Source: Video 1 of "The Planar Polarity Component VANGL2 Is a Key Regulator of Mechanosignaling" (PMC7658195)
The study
The authors compare wildtype mice with Vangl2 Looptail (Lp/+) littermates, using live lung slices, cultured airway and alveolar epithelial cells and a human cell line, to ask what VANGL2 does in cell movement and cell mechanics.

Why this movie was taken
It is the wildtype control; a matching movie shows a Vangl2 Lp/+ slice. A 300 µm thick precision-cut lung slice from a postnatal day 3 mouse, an age when alveoli are forming, was kept alive in serum-free medium. Epithelial cells are labelled with a FITC-conjugated antibody to EpCAM, an epithelial marker, shown here in false colour (orange to white). Widefield z-stacks of 10 planes, 1 µm apart, were taken every 15 min for 13 h with a 40× lens, deconvolved and shown as one tilted 3D view. The printed clock runs from 0:00:00 to 13:00:00. The axes show a field about 338 µm wide and 10 µm deep.

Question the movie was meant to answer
Do the EpCAM-labelled cells in a wildtype slice change position over 13 h, and if so, which ones and how far?

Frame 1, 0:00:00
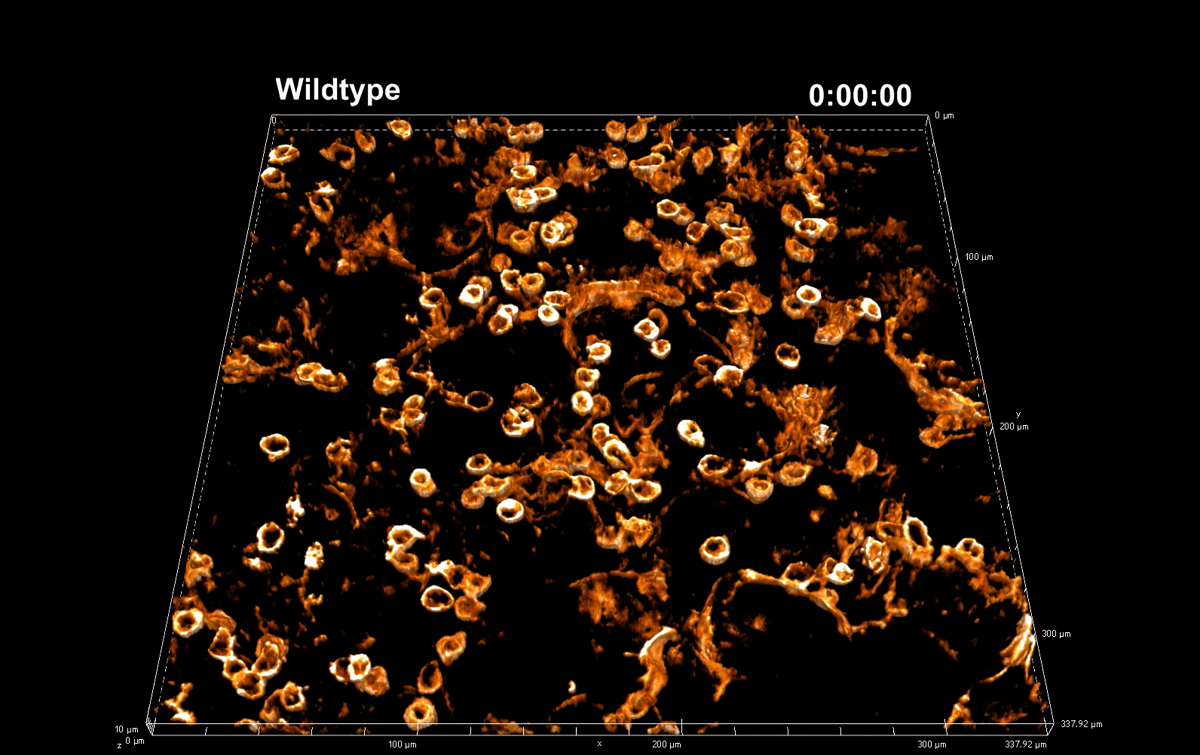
This is the gas-exchange epithelium of a newborn mouse lung, at the age when large saccules begin to be divided into alveoli by septa growing inward from their walls. Two epithelial cell types line these airspaces: compact type II cells, which make surfactant and serve as progenitors, and very thin, spread type I cells, which form most of the gas-exchange surface. Beneath them lie fibroblasts, capillaries and matrix, all unlabelled here. Septation needs cells to rearrange and change shape, which depends on actomyosin and adhesion. VANGL2, known from other tissues to orient such behaviour, is intact in this slice, so the film sets the normal level of motility.

At the start, EpCAM outlines many compact cells roughly 10 µm across as bright rings with dark interiors, as expected for antibody bound at the cell surface. Most are probably type II cells, though some may have rounded up after slicing. They sit singly or in small clusters, many beside curved bands and thin strands of EpCAM-positive epithelium that border dark spaces. Several of these spaces are probably airspaces, but unlabelled tissue would also look dark. One frame cannot show movement; the test is whether individual cells shift relative to these walls, or whether the whole tissue drifts together.

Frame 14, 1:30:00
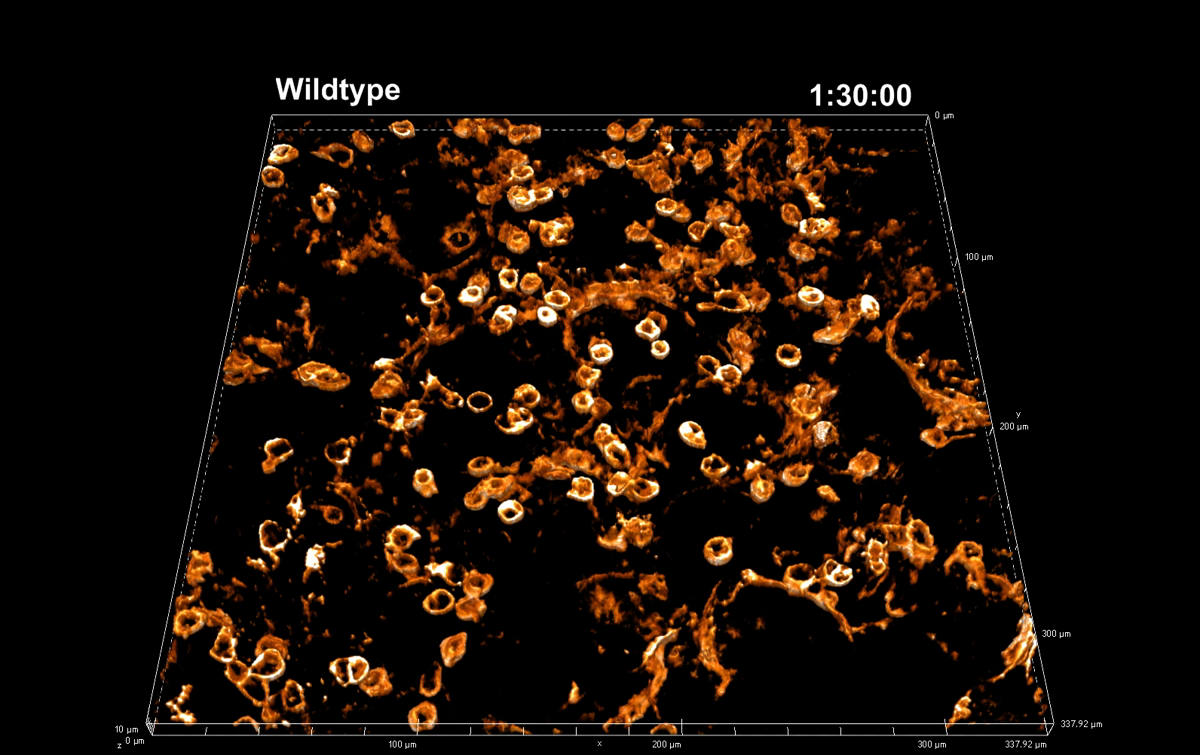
Over the first 90 minutes the epithelium largely holds its arrangement: most compact EpCAM-positive cells keep the same neighbours and the same place beside the airspace walls. Even the isolated cells lying in dark spaces shift by only about a micrometre or two, well under one cell diameter, and the curved walls keep their outlines. That argues for cells still anchored by junctions and matrix, with no fast migration so far. Slow motility could still emerge over the full 13 hours.

A few rings become clearer, notably within a diffuse patch of epithelium where cell outlines sharpen in the first 15 minutes, and some cells near one edge of the slice show wider rings. The tissue probably settled slightly through the 10 µm imaged depth, exposing different levels of these cells, although real shape change is possible. Fine strands and diffuse EpCAM signal between cells gradually weaken; bleaching, antibody loss or uptake, or the same settling could explain this without any epithelium being lost.

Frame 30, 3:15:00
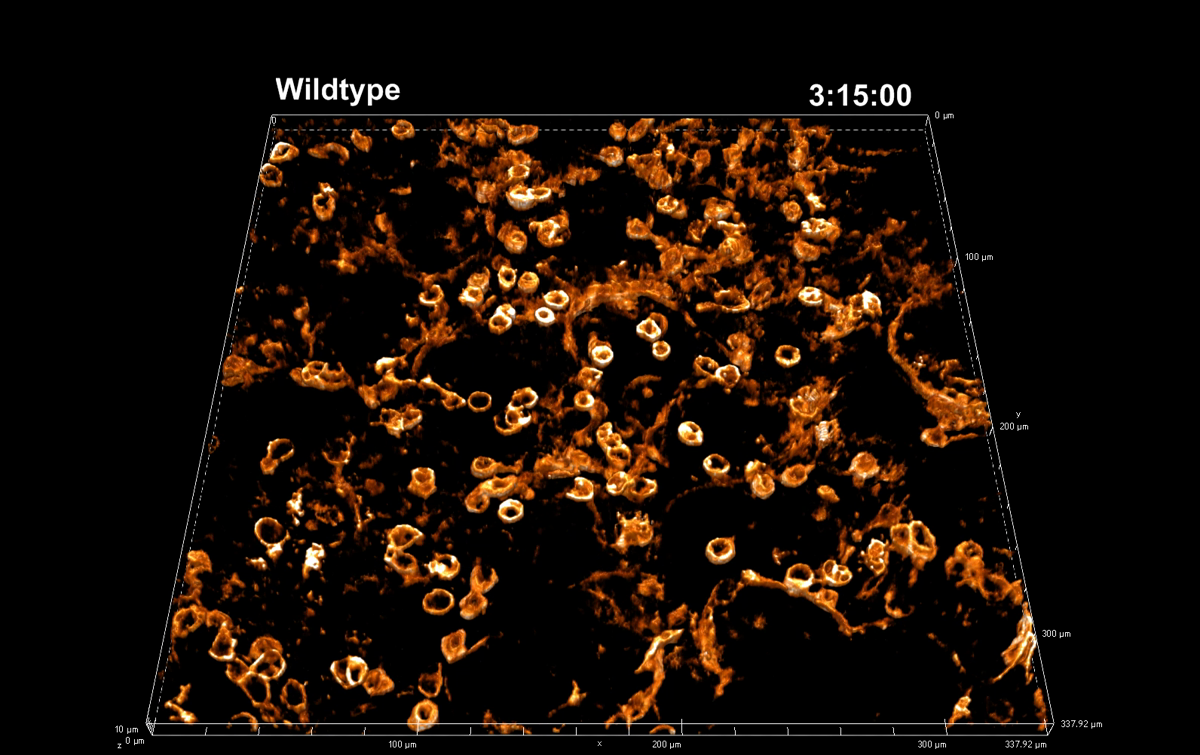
The epithelium still shows no fast migration after more than three hours. Isolated compact cells in the dark spaces stay within about a micrometre or two of their earlier places, small groups beside the curved walls keep their partners, and the walls hold their course. Most cells are therefore either held by their attachments or moving too slowly to show over one interval.

The clearest local change is in a clump of cells near the long curved wall. An EpCAM-positive body there loses its bright, rounded end by about 2:15 and gathers 3 µm or so toward a brighter neighbour, which itself shifts about 2 µm. That could be one cell drawing in its edge, or a fold of wall tilting.

On the opposite side of the slice, outlines change instead: one cell ring breaks up into strands, a nearby compact profile gives way to a thin strand, and other cells open into clearer rings. Slow remodelling is possible, but a slight tilt or sinking of the soft tissue through the imaged depth probably explains much of this.

Some faint strands in the centre become clearer, so bleaching or antibody loss alone cannot explain the earlier fading; depth shift now looks more likely.

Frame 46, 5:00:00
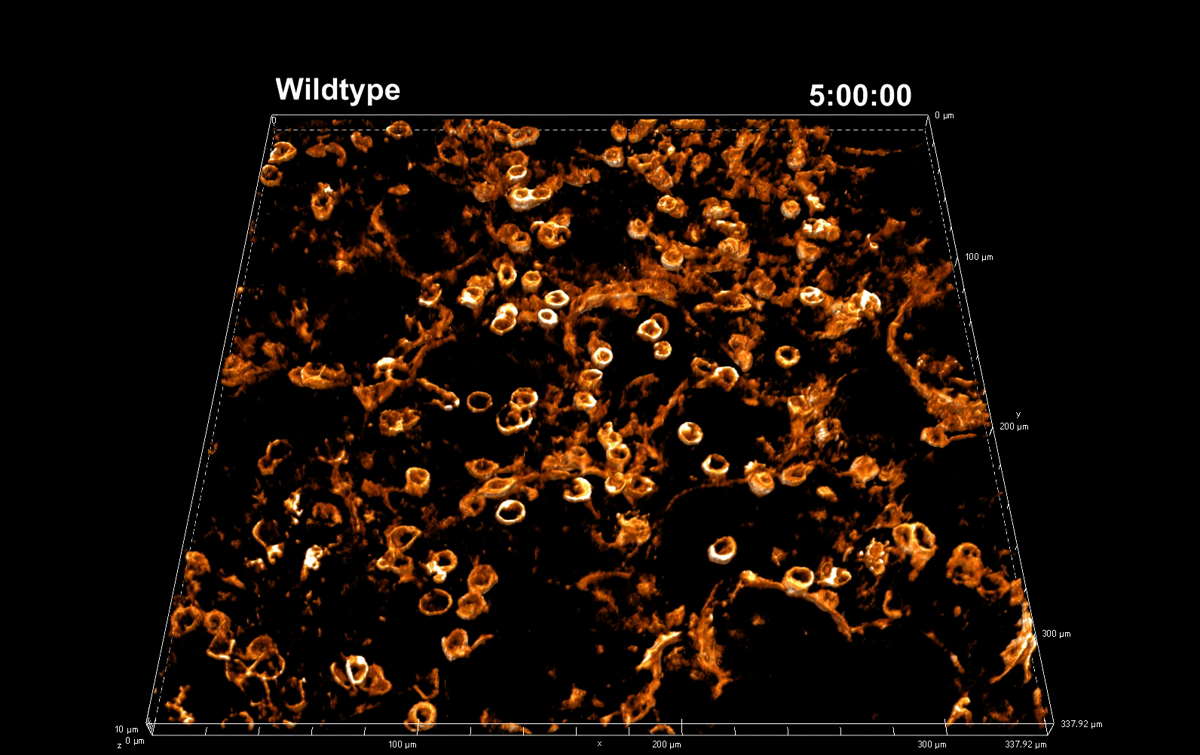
Most of the epithelium remains in place at five hours: compact EpCAM-positive cells keep their neighbours, the curved walls hold their course, and nearly all shift by less than 2 µm. A slower kind of movement is now emerging. Beside the central airspace, an elongated cell whose end reached almost to an isolated ring starts to draw back from it, by nearly 2 µm in this interval, while the ring stays put. In the cluster toward the far edge of the slice, one compact ring has crept about 3 µm past its neighbours since the start. Both fit slow, independent motility, which actomyosin could drive.

Outlines also keep changing. In one pair beside the same airspace, the lower cell's crescent and its brighter inner part merge over about the first hour into a larger, nearly complete ring. Toward the slice side that changed earlier, one large ring opens into a crescent and a strand-like profile becomes a rounded one. Several cells there also shift slightly in the same direction, so slow sagging of soft tissue through the thin imaged depth probably contributes. The closing ring could instead reflect a real shape change, since EpCAM alone shows only the cell surface.

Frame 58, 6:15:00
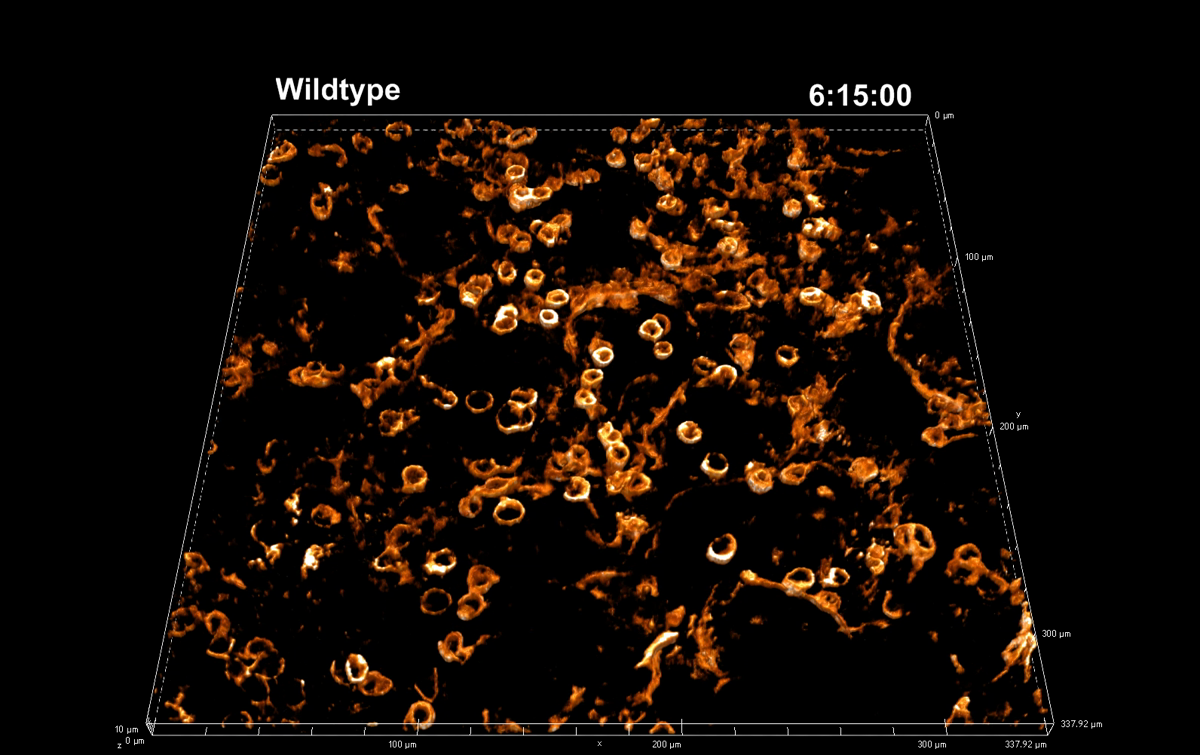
The epithelium is still broadly holding its arrangement past six hours: the isolated cells in the dark spaces, the rows beside the central airspace and the main curved walls keep their places, with shifts under 2 µm in this interval. The elongated cell that began to draw back from the isolated ring continues at about half a micrometre per hour, and the gap between them widens, so at least one cell is moving relative to a neighbour rather than with the tissue.

Cell outlines keep changing in place. Beside the lower wall of the central airspace, a bright crescent fills out toward a ring, while the round cell in the lower airspace does the reverse, losing part of its thin rim to leave a thick crescent; a more peripheral ring opens into strands over the first half hour or so. Opposite changes in anchored cells fit small differences in the depth sampled, although local rounding or spreading remains possible.

Thin and diffuse EpCAM-positive strands fade more widely, including in the centre and along one limb of a curved wall, while most compact cells persist. Gradual label loss or bleaching is plausible again, alongside depth shift. The last step dims the whole field at once, so part of it may be only a brief change in signal, and it does not show that septa are breaking.

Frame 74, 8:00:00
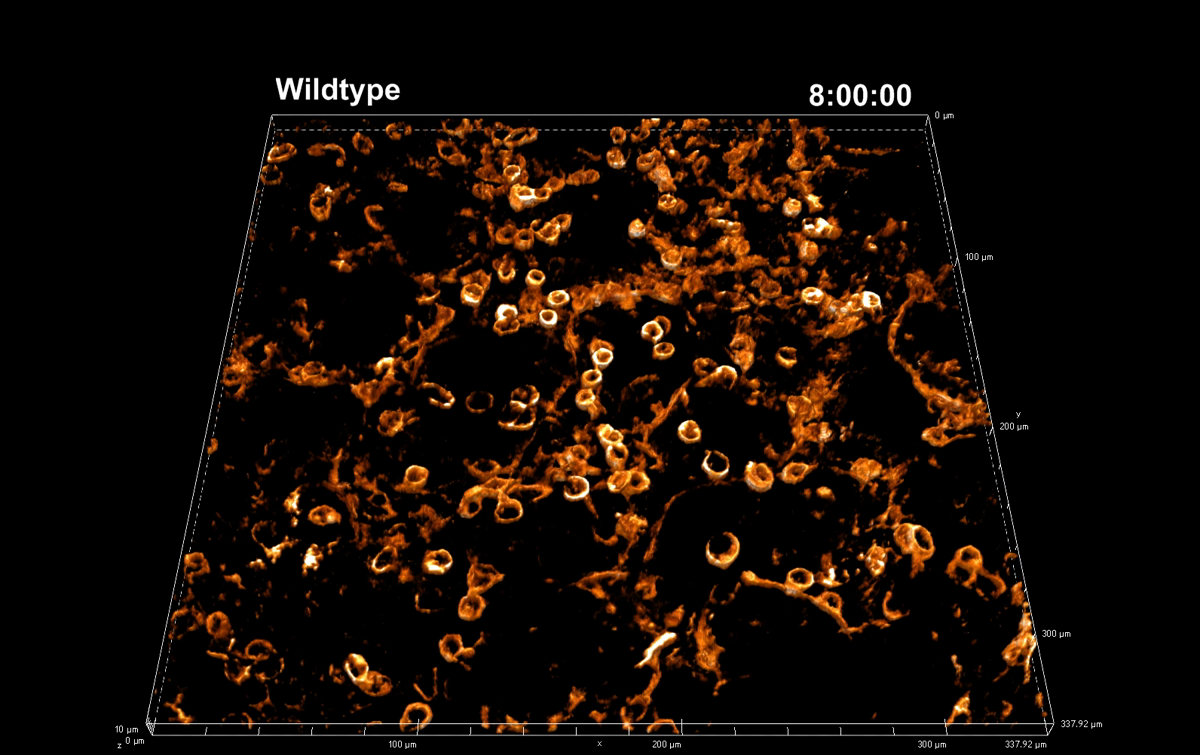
The epithelium still holds its layout at eight hours. The row of compact cells beside the central airspace, the isolated cells and the main walls shift by less than 2 µm in this interval. Small steps are adding up, however: half of the trackable profiles are now more than about 1.7 µm from where they began, and the compact ring in the far cluster has gone about 5 µm, always in the same direction and past a pair that barely moves. Slow migration or a local pull by neighbours would both do this.

Cell profiles change more than cell positions. The large crescent-shaped cell in the lower airspace widens slightly but stays open on one side, and a thin EpCAM-positive strand bordering that space gradually lengthens, possibly the edge of a thin type I cell. Meanwhile, several rings toward one corner of the slice break up or fade, and the lower cell of a pair in the central airspace flattens to an arc. Bleaching cannot make a strand appear, so slow tilting through the thin imaged depth better explains these opposite changes.

One exception is a round cell below the central airspace: late in the interval its ring opens on one side and joins a neighbouring strand. This could be a local shape change or new contact, but a different depth sampled would look similar.

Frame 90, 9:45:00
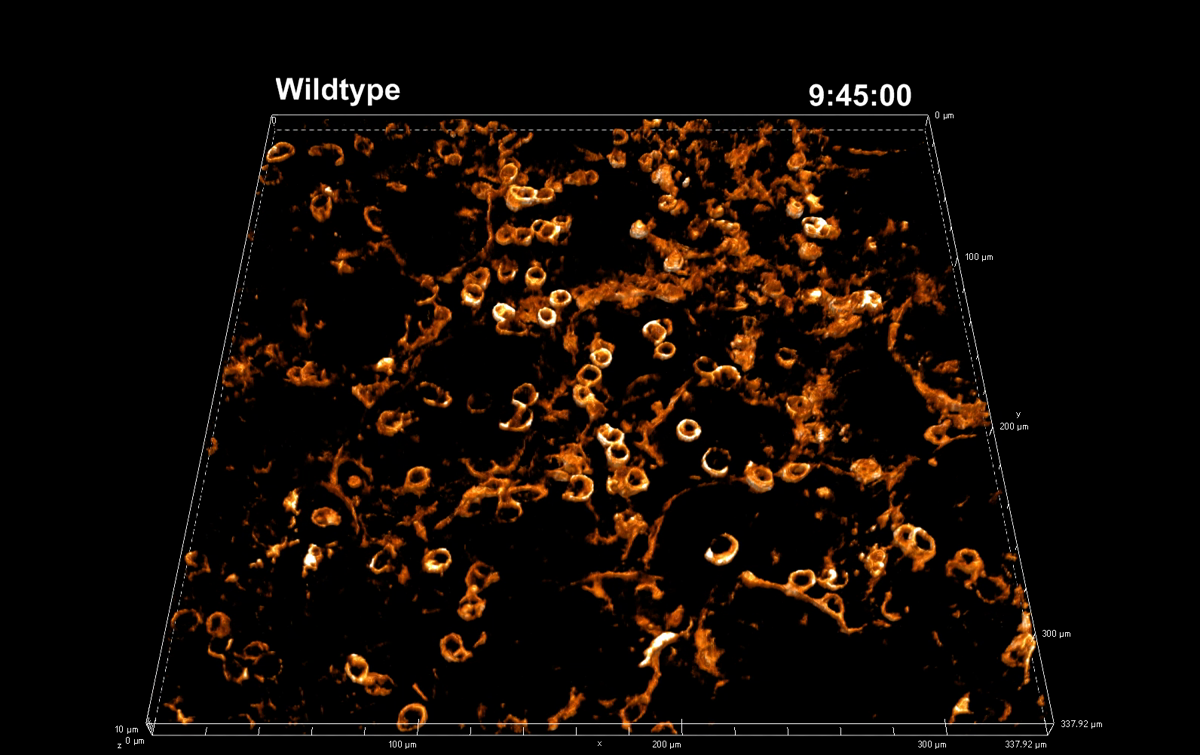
The epithelium shows its wall architecture more clearly while most cells stay near their places. The column of compact cells in the centre and the isolated cells keep their order and shift by only about 1–2 µm, and the ring in the far cluster adds roughly another 1.5 µm to its steady drift.

Thin EpCAM-positive borders become more continuous. The strand over the lower airspace already ran faintly to the compact cells on its rim; now a gap of about 12 µm along its far limb fills in, as expected if those are type II cells set within a thin, probably type I, lining. A second fine border sharpens around an airspace near the far edge, several cell diameters long. Type I spreading could contribute, but borders emerging at separate sites beside nearly stationary cells fit tissue tilting into the imaged depth better.

Other profiles shrink in place, as two rings left of centre flatten into strands. The most striking is a bright round cell in the clump near the long curved wall: at 8:00 it is a full ring with a bright bar inside, and by about 9:15 the ring has faded around a compact core some 5 µm across that stays bright. Bleaching would not spare the core. The cell may be gathering or taking up its antibody-bound EpCAM, or condensing as it dies; a change of depth is also possible, and EpCAM alone cannot tell.

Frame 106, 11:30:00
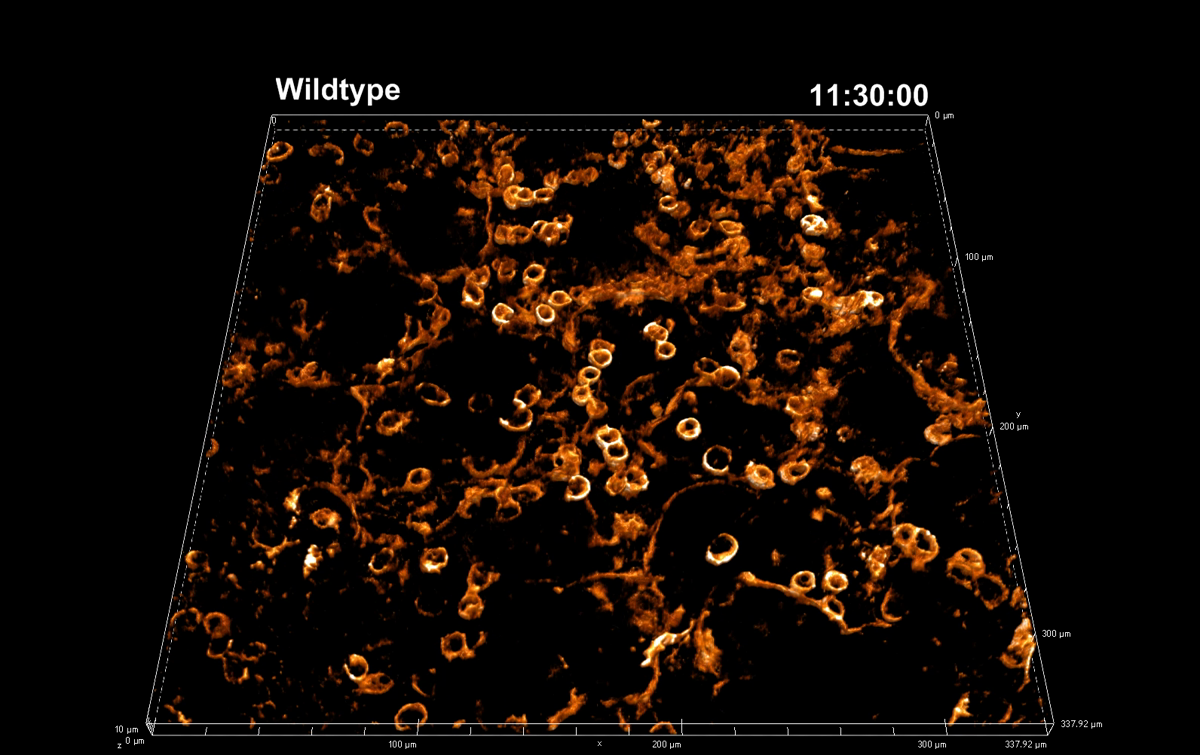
Most of the epithelium is still anchored, but the wall beside the upper central airspace changes abruptly. Two bright, compact cells sit there, one at the wall's base and one at its airspace tip, about 25 µm apart. The basal cell's profile smears at 10:15 and is gone by 10:30. At 10:45 a similar rounded profile appears beside the tip cell, which has not moved, and by 11:00 both are replaced by a dimmer, curved EpCAM profile about 20 µm long running toward the wall. By 11:30 only a diffuse patch remains there. Nearby rings keep their places and brightness, so this is local, not a change in the whole field. The middle profile could be the basal cell carried some 16 µm along the wall, but that would be far faster than any other cell here. The wall slipping in depth, or rounded cells detaching and leaving the imaged layer, is at least as likely as crawling. Two rings also emerge nearby, which favours a shift of the wall.

Elsewhere, isolated cells and the central column again move only about 1–2 µm. The thin border of the lower airspace becomes more continuous, and a compact cell on its opposite wall resolves into a full ring without travelling, which fits continued tilting.

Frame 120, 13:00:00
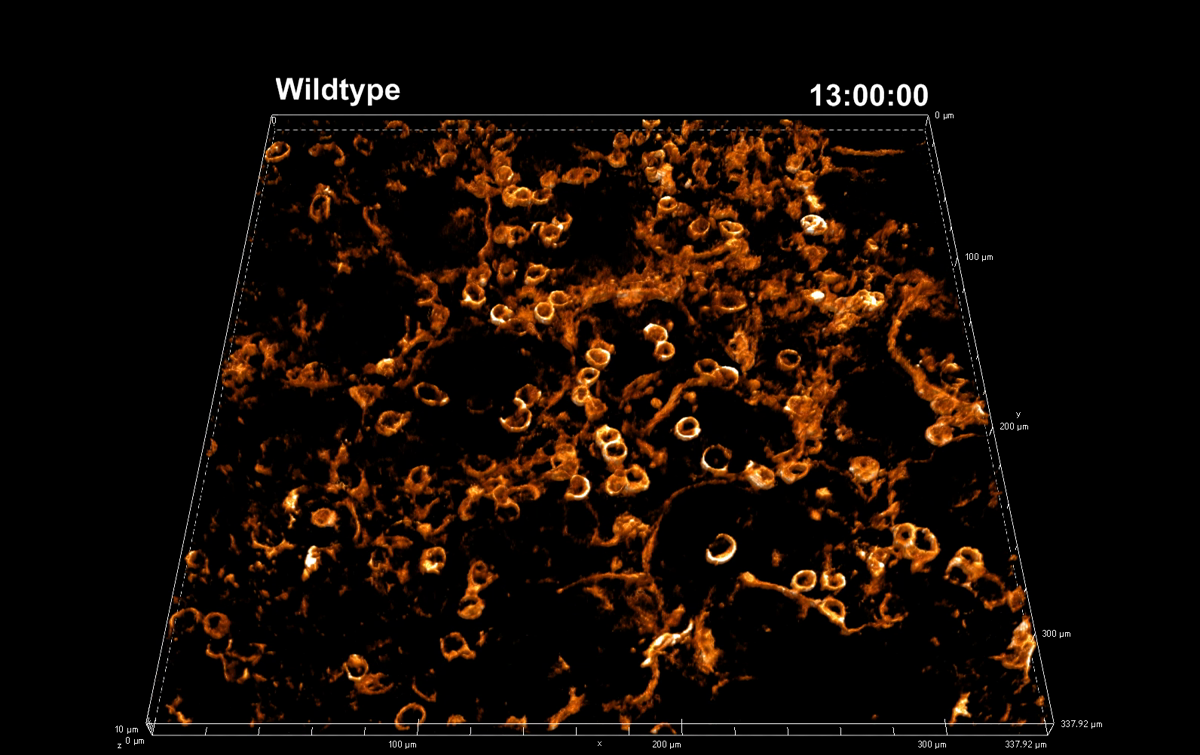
The epithelium ends the film with its layout intact: the central column, the isolated cells and the small groups along the airspace walls keep their neighbours, with shifts under 2 µm in this last interval. Over the whole film the small steps add up. Profiles that can be followed throughout end a median of 2.2 µm and a mean of 2.6 µm from their start, with almost no shared drift. The ring in the far cluster has gone about 9 µm, and the elongated cell beside the central airspace has drawn back about 6 µm from the isolated ring and closed into an oval. Junctions and matrix probably hold most cells while actomyosin moves a few of them slowly.

The strand running up to a pair of compact cells above the central airspace thickens into a continuous band, while the lining of the lower airspace keeps its course without getting clearly stronger. Meanwhile, the faint isolated ring left of the central column all but disappears and several rings left of centre dim or break up. Gain on one side and loss on the other again fits tilting through the thin imaged depth better than type I spreading, with some label loss.

No cell clearly crawls far along a septum in these 13 hours. Cells that faded or left the imaged depth could not be followed, so the fastest movers may be missing.

